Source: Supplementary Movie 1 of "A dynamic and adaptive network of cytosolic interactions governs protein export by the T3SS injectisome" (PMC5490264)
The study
The authors tag soluble proteins of the type III secretion system (the injectisome, which bacteria use to inject effector proteins into host cells) in live Yersinia enterocolitica, and study where these proteins are, what they bind and how they move.

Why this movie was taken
It is one of a set that images EGFP-tagged YscQ or YscL at different exposure times (100, 40 and 15 ms). This one shows EGFP-YscQ, a C-ring protein, at 100 ms exposure, one frame every 180 ms; 16 frames, so about 2.7 s if all are consecutive. The tagged gene replaces the normal one on the virulence plasmid. Single grey panel of fluorescence; brighter means more EGFP-YscQ. Live bacteria on an agarose pad, wide-field microscope. The image is very small (30 by 43 pixels), with no scale bar or clock. Calcium condition, any further mutation and image processing are not stated for this movie.

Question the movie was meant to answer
At this exposure time, where is the EGFP-YscQ signal in the bacterium, and does its pattern change from frame to frame?

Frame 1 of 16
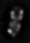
Yersinia enterocolitica builds injectisomes across its two membranes, and EGFP-YscQ marks their cytosolic face. There YscQ works with YscK, YscL and the ATPase YscN beneath the export gate, where effectors are thought to be sorted and prepared for passage through the needle. In earlier FRAP work, YscQ at injectisomes exchanged with a cytosolic pool with a half-time of 68 s in secreting bacteria and 134 s in non-secreting ones (PMC4295842), so this soluble part is not a fixed base. The movie asks where YscQ resides within a 100 ms exposure, and whether that pattern holds from one 180 ms interval to the next.

At this moment YscQ is concentrated in several patches at the cell edge, as expected if it is docked at injectisomes. In one half, patches line both flanks around a darker interior; in the other, one patch far outshines the rest, probably because several injectisomes cluster there, too close to resolve. The waist between the halves suggests a dividing cell or two touching cells, but no membrane marker settles this. Fainter signal between the patches may be unbound YscQ or out-of-focus foci, and any background subtraction or deconvolution would make the cytosolic pool look smaller than it is. A single frame cannot separate stable docking from transient crowding; persistence in place will.

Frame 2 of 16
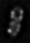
YscQ stays docked at the same edge sites over this interval. The brightest patch and the flank patches of the other half all hold position, which favours attachment to injectisomes over chance crowding. A freely diffusing complex of this size could probably cross much of the cell's width within 180 ms, so unbound YscQ should not redraw the same map.

The weaker signal is less constant. In the half with the brightest patch, YscQ along the opposite flank now forms two more even spots, and the diffuse patch near the waist has shifted slightly and gained a clearer edge. Unbound YscQ moving between exposures could do this, but so could photon noise, especially if sharpened by processing. The brightest patch has dimmed somewhat. With exchange taking about a minute, well under 1% of docked YscQ should turn over in 180 ms, so noise, bleaching or a small focus change is likelier than release. One interval cannot show a trend.

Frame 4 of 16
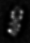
YscQ remains docked at the main edge sites over these 360 ms, while the weaker pool between them keeps rearranging. The four flank foci in one half and the brightest focus in the other hold position, and one flank patch now separates into two foci, probably neighbouring injectisomes or small clusters at the limit of resolution.

The brightest focus has gained intensity over both intervals, so bleaching cannot be the main cause of its earlier dimming. Exchange over about a minute would replace well under 1% of docked YscQ in this time, so focus, noise or unbound YscQ passing close by is likelier than new docking.

YscQ signal now forms a patch across the waist itself, joining the two halves, and fills the formerly darker interior of the half with the brightest focus. The flank patch near the waist fades, and one of the two even spots on the opposite flank weakens. Cytosolic YscQ complexes redistributing between exposures would fit, but these faint changes are near the frame-to-frame flicker, so this movie does not yet demonstrate that movement.

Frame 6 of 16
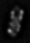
YscQ keeps its docking sites through another 360 ms: the four flank foci and the brightest focus stay in place while their intensities change unequally. The brightest focus dims over both intervals and both foci on the flank on its side also weaken, yet the foci across that half hold their brightness. Uniform bleaching would dim them all, and minute-scale exchange is far too slow, so a slight focus change or noise is likelier than release.

In the half with the brightest focus, the flank spot that had faded returns at the same place and stays, while its neighbour weakens. That recurrence suggests both are dim docking sites, rather than the passing cytosolic YscQ considered earlier.

The interior between these sites darkens again, and the patch near the waist stretches inward. In other work, mobile YscQ complexes diffuse at about 1-2 µm² per second (PMC10769875), so a free one would wander roughly 0.6-0.9 µm during one 100 ms exposure, close to a cell's width. Free YscQ should therefore blur into broad haze rather than compact patches, and the faint reshaping of that haze still cannot be separated from noise.

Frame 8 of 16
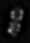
YscQ holds its docking sites through another 360 ms. All four flank foci in one half and the brightest focus in the other stay put, and the two dim spots on the opposite flank persist in place even as their relative brightness shifts. This strengthens the reading that those two spots are also docked YscQ.

The weaker signal behaves differently. The YscQ patch near the waist spreads into an even haze, then a band of YscQ appears along the flank, reaching the brightest focus. Signal in the gap beside that focus rises by about two thirds within one 180 ms interval, far more than the flicker of similarly dim regions so far, so photon noise alone is an unlikely cause. Fully free complexes would smear over about a cell's width in one exposure; the band's compactness suggests YscQ that is slowed or briefly held near the membrane, although this is a guess from a single exposure.

The haze that linked the two halves also gives way to a darker gap. A septum could not form in 180 ms, so neither the bridge nor the gap reveals whether the cytoplasm is continuous. This fainter change could still be noise or out-of-focus foci.

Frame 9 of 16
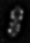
YscQ keeps its strong docking sites through another 180 ms, while its weaker signal gathers differently between them. The brightest focus and the four flank foci of the other half stay in place with only modest brightness changes.

Along the flank near the waist, the band of YscQ that reached toward the brightest focus is gone, leaving a compact spot close to where the earlier waist patch lay. That return suggests the patch may include a dim docking site, with unbound YscQ blurring over it in some exposures, so it should not be read as purely cytosolic. On the opposite flank, the two dim spots even out into one strip, and YscQ signal near the far pole becomes more compact.

Faint signal again spans the waist, which fits the earlier caution that the gap was not a septum closing. Diffusing YscQ complexes could rearrange this fast, but noise sharpened by processing could produce similar dim spots.

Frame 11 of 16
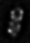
YscQ stays docked at its main sites through another 360 ms: the brightest focus and the four flank foci of the other half keep their places. The brightest focus regains intensity while the neighbouring waist spot dims, so again these sites do not fade together as uniform bleaching would predict. The two foci on one flank, merged before, separate again, which supports adjacent docking sites near the resolution limit.

The faint YscQ signal crossing the waist first broadens, then in the latest exposure gathers into an arc that closes the rim around the dark interior. YscQ complexes diffusing in the cytosol could collect there briefly, perhaps because the nucleoid hinders large complexes. Dim foci on a curved membrane, or processed noise, could look similar, and one exposure cannot establish a septum.

On the opposite flank of the half with the brightest focus, the dim spot farther from the waist fades into haze while its neighbour remains, making its earlier reading as docked YscQ less secure.

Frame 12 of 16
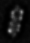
YscQ keeps its strong docking sites for another 180 ms while the weak arc along the waist breaks up. The arc loses its section next to one flank and leaves haze toward the other, so it was neither a lasting YscQ structure nor evidence of a septum.

At the same time, faint YscQ signal extends toward the far pole of that half, beyond the flank foci, while its interior stays dark. Unbound YscQ complexes moving around a nucleoid-filled centre could produce this, but it does not show that the same molecules travelled from waist to pole, and noise could still contribute.

In the half with the brightest focus, the dim spot that had faded into haze returns at its old place beside its neighbour. This second recurrence restores some support for a weakly occupied docking site there, since passing YscQ would have little reason to revisit one spot.

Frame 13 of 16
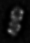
YscQ stays docked at the brightest focus and the four flank foci of the other half for another 180 ms, but not all of them keep their strength. On one flank of that other half, the focus nearer the far pole dims by nearly a fifth, to about 70% of its first-frame signal, while its counterpart across the cell holds. Whole-cell YscQ signal has fallen only about 8%, so uniform bleaching does not explain it. A small tilt or focus change, or uneven bleaching, is likelier than release, which at minute-scale exchange should be far smaller.

A tail of YscQ now joins the brightest focus to the haze at the near pole, as it did in the first exposures. Because the peak hardly moves and dims only slightly, docked YscQ probably has not slid along the membrane. Unbound YscQ near the pole, or a dim focus on the curved membrane there, could fill this gap, and noise could add to it. On the opposite flank, the two dim spots blend into one curved strip, as two weakly occupied sites at the resolution limit would.

In the other half, faint YscQ again borders the dark interior on its waist and pole sides. This fits large complexes being kept out of a nucleoid-filled centre, but no DNA marker tests that.

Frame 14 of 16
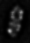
YscQ remains docked at its main sites for another 180 ms, while the weaker signal between them changes again. The tail that joined the brightest focus to the near pole breaks, leaving a round focus in its old place and a separate dim patch at the pole. This supports the earlier view that docked YscQ did not slide along the membrane: unbound YscQ, or a dim polar docking site, probably filled the gap.

In the same half, a faint band of YscQ now crosses from the waist spot to the opposite flank, where the two dim spots separate again at their former places, further support for two weakly occupied sites.

In the other half, YscQ signal fills in between the two foci of one flank and strengthens toward the far pole, as the interior darkens. The fading focus on the other flank does not recover. Peaks there shift by less than one camera pixel, too little to show movement of injectisomes. Mobile complexes skirting a nucleoid could produce this redistribution, but processed noise could too.

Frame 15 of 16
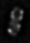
YscQ stays docked at the brightest focus and the four flank foci of the other half for another 180 ms, while the weaker sites change unequally. On the flank opposite the brightest focus, the dim spot nearer the waist brightens as its neighbour fades into haze, for the second time. An occupied injectisome carries about 22 YscQ copies in other work (PMC4295842) and exchanges them over a minute or more, so it should not empty and refill this fast. Nor does the farther spot empty: it loses only about a fifth of its signal, little more than the flicker of such dim sites, enough to hide it beside a brighter neighbour. Its fading is therefore not evidence against docking, and a weakly occupied injectisome remains a fair reading, with passing YscQ or noise adding to the change.

The tail from the brightest focus toward the near pole reappears while the peak holds, again arguing against sliding. The waist spot disperses into haze that reaches the other half's flank, where two foci blend into a strip. Mobile YscQ could spread this way, but the faint bridge still does not show that the two halves share cytoplasm.

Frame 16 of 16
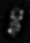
YscQ ends the movie at the same five sites, but one of them has weakened steadily. On one flank of the half with four foci, the strip does not resolve back into two equal foci: the focus nearer the waist keeps its strength while the one nearer the far pole sinks to a dim remnant, about 60% of its first-frame signal, when the whole cell has lost only about 8%. Exchange with a half-time of a minute or more would turn over at most about 3% of docked YscQ in 2.7 s. The flank around this focus dims too while the opposite flank holds, so a slight tilt or focus change is probable; uneven bleaching is possible and loss of YscQ is not shown.

The tail at the near pole loses definition without moving the brightest focus. Opposite that focus, the spot nearer the waist dims as its neighbour returns as a broad patch. A band of YscQ crosses the waist obliquely, much as one did about two seconds earlier; mobile complexes, out-of-focus foci or processed noise could produce it.

Across about 2.7 s, then, docked YscQ keeps its places while weaker signal changes. Cytosolic diffusion is a plausible cause, but a strain unable to assemble injectisomes, or single-molecule tracking, would be needed to separate it from noise.

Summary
YscQ works at the cytosolic face of the injectisome, where it is thought to help sort effectors for export. Earlier FRAP work showed it exchanging with a cytosolic pool with a half-time of one to two minutes (PMC4295842).

Over about 2.7 s, assuming consecutive frames, YscQ showed two behaviours. Five strong foci at the cell edge, four flanking one half and the brightest in the other, kept their places to within a pixel, as expected for YscQ docked at injectisomes. Their brightness varied unequally: the brightest focus peaked at 0.54 s, was dimmer at 0.9 s and stronger again at 1.8 s. One flank focus faded steadily to about 60% of its first signal, while the whole cell lost only about 8%. Its flank dimmed with it, so a small tilt or focus change is likelier than release.

Weaker YscQ signal was rearranged within single 180 ms intervals. The clearest case is a band beside the brightest focus at 1.26 s, gone by 1.44 s, which stands well above the usual flicker. A tail from that focus to the near pole was present at 0, 0.36 and 0.54 s, and again at 2.16 s before breaking at 2.34 s. Signal bridged the waist at about 0.54-0.9 s and again at 2.7 s. Unbound YscQ complexes could cause these changes, but noise, processing and out-of-focus foci could account for many of them.

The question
The movie answers this partly. It clearly shows where most visible YscQ lies: in foci at the bacterial edge, with weaker signal between them, at the waist and near the poles. Frames 1, 6, 11 and 16 show the five sites persisting, one of them much dimmer at the end. The weaker pattern does change from frame to frame throughout, most convincingly in frames 7 to 9.

The cause of those changes is not settled. Signal flickers by about 10% at bright foci and 20% in the dimmest parts of the cell, with no memory from one frame to the next. Photon noise and a modest number of fast-moving complexes would both give roughly this. In the companion 15 ms movie of EGFP-YscQ the flicker is larger, as less motion blur or fewer photons would each predict. No injectisome marker or assembly-deficient strain is shown. At 100 ms, fast molecules also blur, so this movie alone cannot give their speed or the size of the mobile pool.

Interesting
One focus outshines the others throughout. YscQ there may serve a cluster of unresolved injectisomes, or occupy one machine more fully. Clustering seems likelier, with moderate confidence: in other work YscQ copies per machine vary little (PMC4295842) and many injectisomes sit in clusters (PMC10769875). Super-resolution imaging of YscQ with a labelled membrane-ring protein such as YscD would count machines and YscQ per machine.

The half with four foci keeps a dark interior, while the other half is often hazier. The nucleoid may hinder large YscQ complexes, but edge-docked YscQ and deconvolution or background subtraction could produce the same hole, so confidence is low. A DNA stain, unprocessed images and free EGFP for comparison would test this.

The band at 1.26 s is compact, yet freely diffusing YscQ should smear over about a cell's width in 100 ms. YscQ complexes may be slowed or briefly held near the membrane, perhaps beside a partly assembled injectisome. Confidence is low, because it is one exposure. Single-molecule tracking with YscD co-labelling, repeated in a strain lacking YscD, would show whether YscQ pauses there and whether pausing needs an injectisome.

